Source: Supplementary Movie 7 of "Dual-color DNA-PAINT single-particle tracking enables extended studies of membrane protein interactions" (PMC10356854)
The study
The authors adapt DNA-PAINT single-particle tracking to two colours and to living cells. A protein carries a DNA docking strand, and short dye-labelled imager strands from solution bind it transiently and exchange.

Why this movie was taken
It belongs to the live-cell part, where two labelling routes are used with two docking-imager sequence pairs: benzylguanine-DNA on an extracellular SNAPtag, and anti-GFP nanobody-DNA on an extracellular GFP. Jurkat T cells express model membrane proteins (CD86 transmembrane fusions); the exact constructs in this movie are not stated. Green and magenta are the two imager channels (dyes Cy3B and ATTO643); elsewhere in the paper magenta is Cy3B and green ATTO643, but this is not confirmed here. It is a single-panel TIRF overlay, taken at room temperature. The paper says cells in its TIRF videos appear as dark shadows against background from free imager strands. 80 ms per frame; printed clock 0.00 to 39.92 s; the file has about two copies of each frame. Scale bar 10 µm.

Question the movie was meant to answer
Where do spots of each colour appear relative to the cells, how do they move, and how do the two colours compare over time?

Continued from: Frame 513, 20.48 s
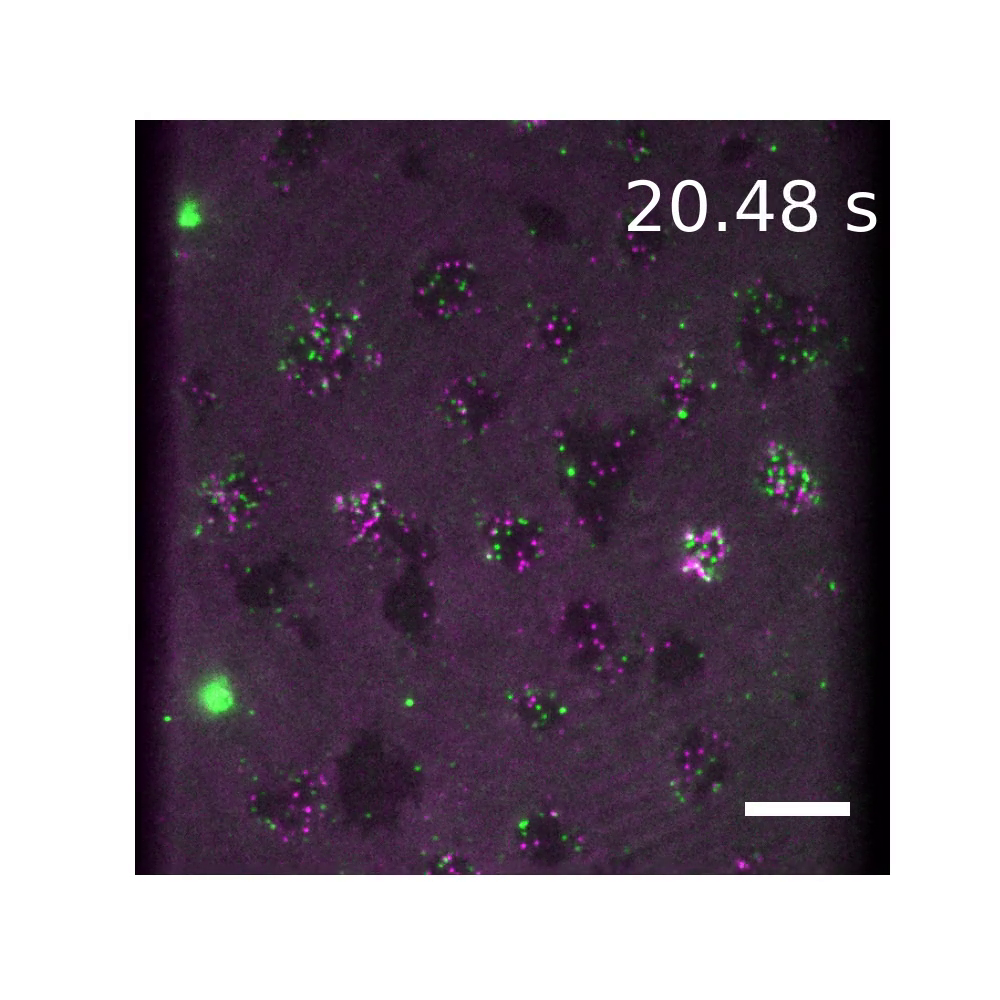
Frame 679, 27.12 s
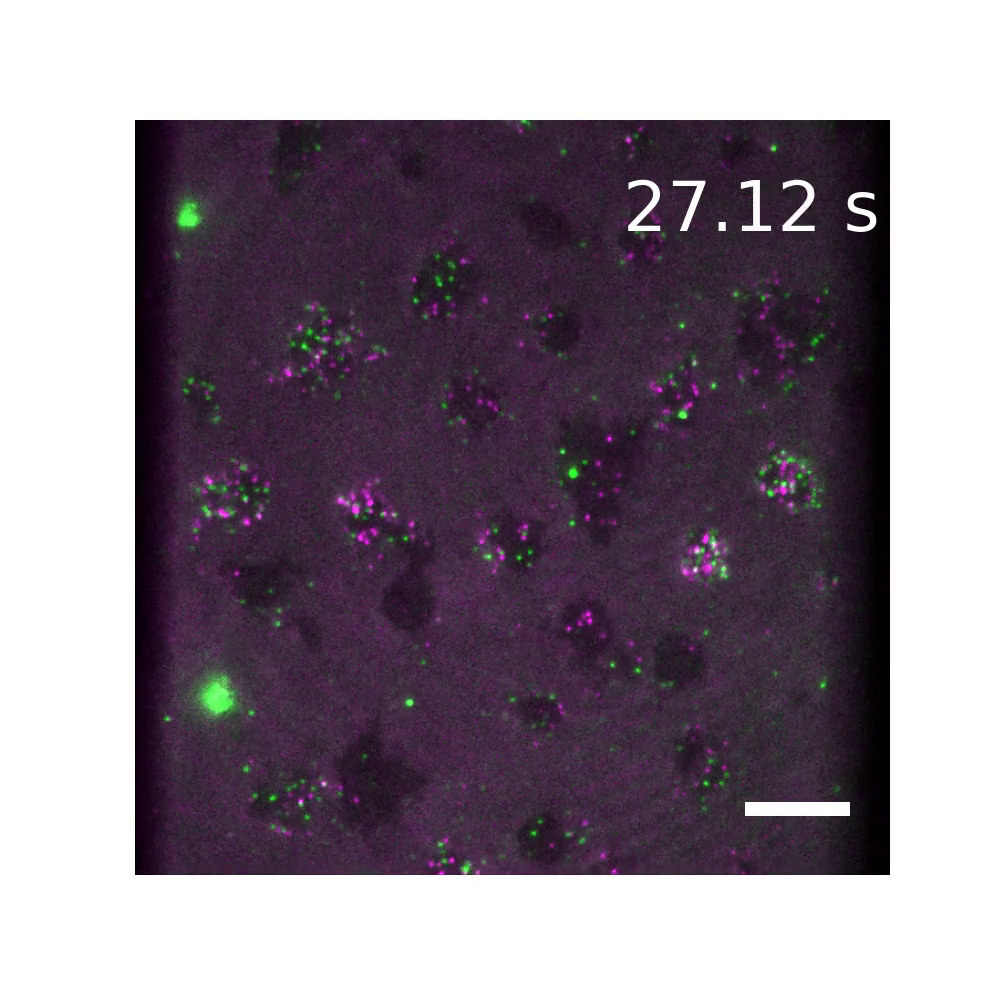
The cells keep remodelling their contacts with the glass while labelled proteins move within them. The large, nearly empty cell, which at 20 s had short teeth mainly along one edge, now has a star-shaped footprint with points on several sides, held across consecutive frames. Its area has not fallen while the points lengthened, which favours actin-driven protrusion over retraction between adhesion points; actin is not labelled here.

The small round cell above the triangular one has lost about half of its spots, while its shadow has become darker and rounder. Closer contact may be excluding imager, but the triangular cell argues against a simple rule: its dark shadow still holds many mobile spots, mostly in the magenta channel. That imbalance could reflect unequal tagging or imager binding.

The compact crowded cell remains labelled in both channels but shows fewer merged bright patches, so the strong clustering at 20 s was temporary. Crowded cells remain well populated, as exchange predicts. The bright spot on the triangular cell's margin now lies about 0.7 µm from its first position, and a second marginal spot has followed it, as expected if both ride on a slowly moving cell edge. No two-channel pair clearly travels together.

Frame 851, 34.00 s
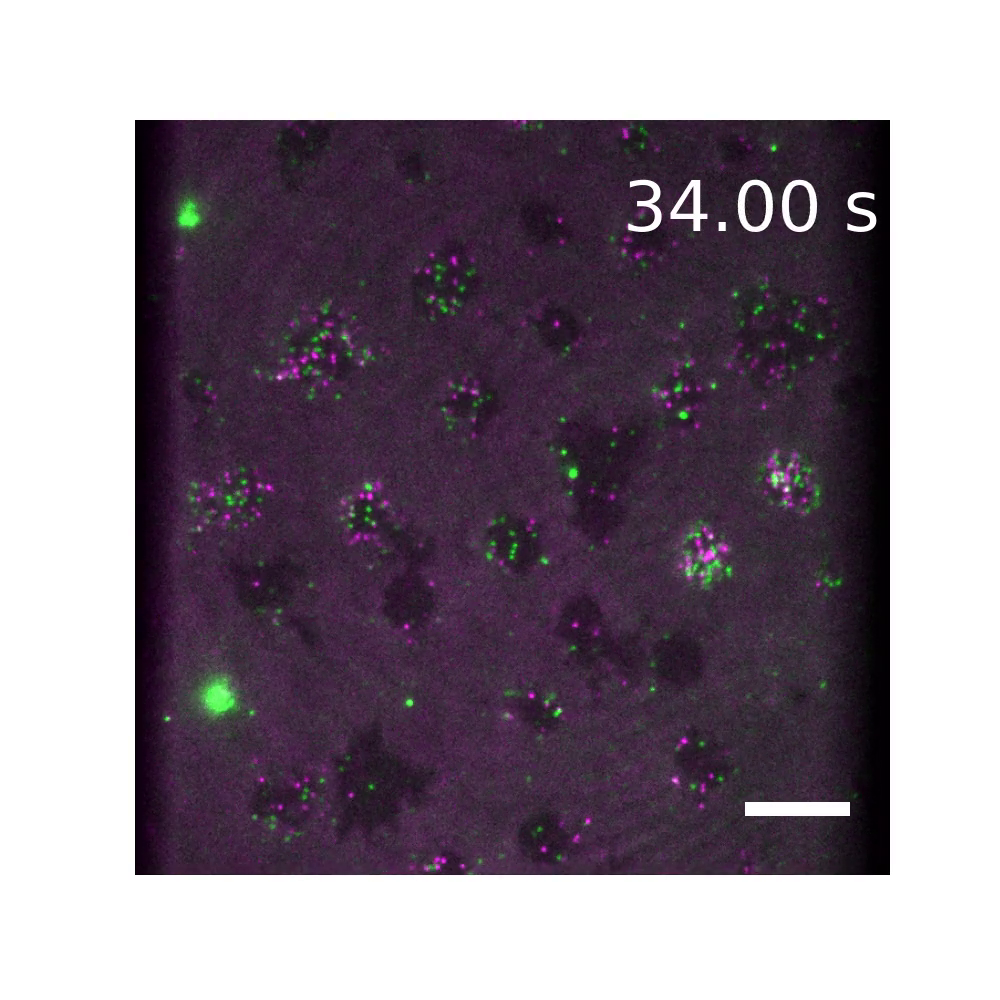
Labelled proteins keep diffusing beneath sparse as well as crowded cells. In the small round cell above the triangular one, a magenta-channel spot stays bound near the centre for about 2 s up to this frame and wanders over several tenths of a micrometre in steps like those elsewhere, so nothing marks it as confined or stuck. Bound signal lasting inside this dark footprint weakens my idea that close contact excludes imager; few available docking strands fit as well.

The contacts keep remodelling. Beyond the triangular cell's tip, the gap between two sparsely labelled round cells has darkened as a faint shadow filled it, and spots of both channels appear there; one cell has probably extended a thin sheet or protrusion toward the other. The large cell at the upper right keeps about the same footprint but now carries more green-channel spots, spread more evenly beneath it, so changed binding or diffusion explains this better than new contact. The star-shaped cell keeps its points and looks more ragged.

Channel balance also drifts: the triangular cell has lost much of its magenta-channel excess, so that was not a fixed tagging bias. Crowded cells remain labelled, consistent with exchange, but no pair clearly travels together.

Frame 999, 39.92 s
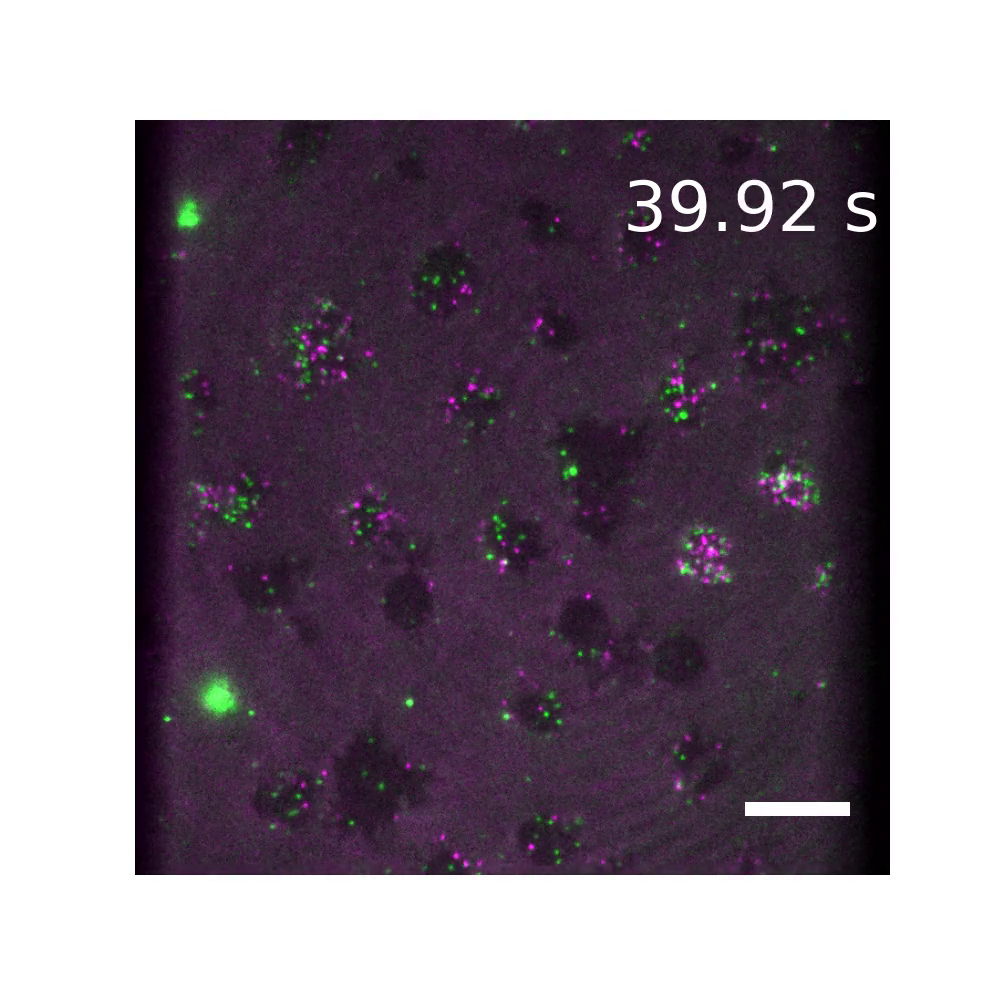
Imager exchange probably still maintains both tagged populations at the end: after 40 s, crowded cells keep many spots of each channel, and these still rearrange between frames. Since the start, the number of magenta-channel spots has fallen by about a sixth, whereas green-channel spots have not declined, so replacement seems nearly complete; the small loss could reflect bleaching of docking sites or fewer proteins in contact.

Some distributions have changed. The round, well-filled cell beside the triangular one has most of its signal along one side in the last few frames, but spots lay on both sides within the previous second, so chance diffusion and binding may suffice. In the small round cell above the triangular one, the central magenta-channel spot is gone and several spots lie toward one margin; release, bleaching or movement all fit.

The nearly empty star-shaped cell keeps its points, including one long spike, and has not shrunk, so it remains spread with active or lasting protrusions. The triangular cell's shadow is essentially unchanged, while the bright spot on its margin has moved part of the way back.

Both proteins diffuse within the same cells with no obvious difference by eye. Overlaps recur, and one at a cell margin shifts jointly by about half a micrometre within the last second, too briefly to establish pairing.

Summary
Jurkat cells display DNA-tagged model proteins, and each imager makes one protein visible for as long as it stays bound. Both populations were labelled at 0 s, and between 0 and 0.40 s they rearranged beneath cells whose outlines held still, as expected for lateral diffusion. Most tracks are short, with a median near 0.6 s and one in ten of the linkable ones lasting about 2 s or more, and new tracks keep starting until 39.92 s. Over the movie the number of green-channel spots does not decline and that of magenta-channel spots falls by about a sixth, so imager exchange is the likeliest reason the cells stay labelled. Molecules also enter and leave the contact, and bleaching was not measured separately.

Individual cells were less constant than the field. One mainly green-channel cell lost more than half of its spots by 27.12 s and regained some by 39.92 s. Magenta-channel spots inside the triangular cell rose from almost none to about four by 14–28 s and then fell. Some contacts also changed. A nearly empty cell spread by roughly 10–25% and grew points that were still present at the end, the large upper-right shadow extended over the first 20–25 s, and the forked arm of another nearly empty cell thinned. After about 25 s a faint shadow filled the gap between two sparse cells. The triangular cell's outline hardly changed.

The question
The movie answers the question partly. Location is clear: throughout, about 90% of magenta-channel and 83% of green-channel spots lie within or next to cell shadows that cover about a third of the field, at very different densities between cells. The green channel has more persistent spots on bare glass. Movement is clear: well-separated spots take a median step of about 0.19 µm in 80 ms in both channels and spread at about 0.16 (magenta) and 0.15 (green) µm²/s, so the two populations are equally mobile within this measurement, which misses the fastest steps and crowded regions.

The channels overlap more than chance predicts: about 8% of green-channel spots lie within 0.25 µm of a magenta-channel spot, against 3–4% when one channel is displaced. Shared membrane regions, occasional pairing or slight signal bleed could all contribute. Joint movement is rare and brief: six runs lasting 0.6–1.0 s, against none or one in displaced controls, and no long-lived travelling pair.

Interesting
The bright spot beside the triangular cell moves although the cell's outline does not. It creeps about 0.7 µm toward the cell's tip by 27 s and partly returns by 39.92 s; a second spot on the same margin follows later, while spots on glass stay within about 0.1 µm. Both may be aggregates attached to a slowly flowing cell edge. I am fairly sure of the movement, less of its cause; a membrane or actin marker would test this.

Some cells change shape while carrying little bound imager, notably the star-shaped one. They may be live cells with few available tags. I am confident of the shape change, less of its cause; a membrane dye, an actin reporter and total SNAPtag or GFP signal would separate the possibilities.

At a few fixed places beneath cells and on glass, signal switches on and off repeatedly. One site under a nearly empty round cell is lit in about 40% of frames, in episodes from under a second to about 9 s. An immobile docking strand visited by successive imagers would do this, as would a sticky site that binds imager repeatedly. I am unsure which; adding an imager without a matching docking strand would tell.

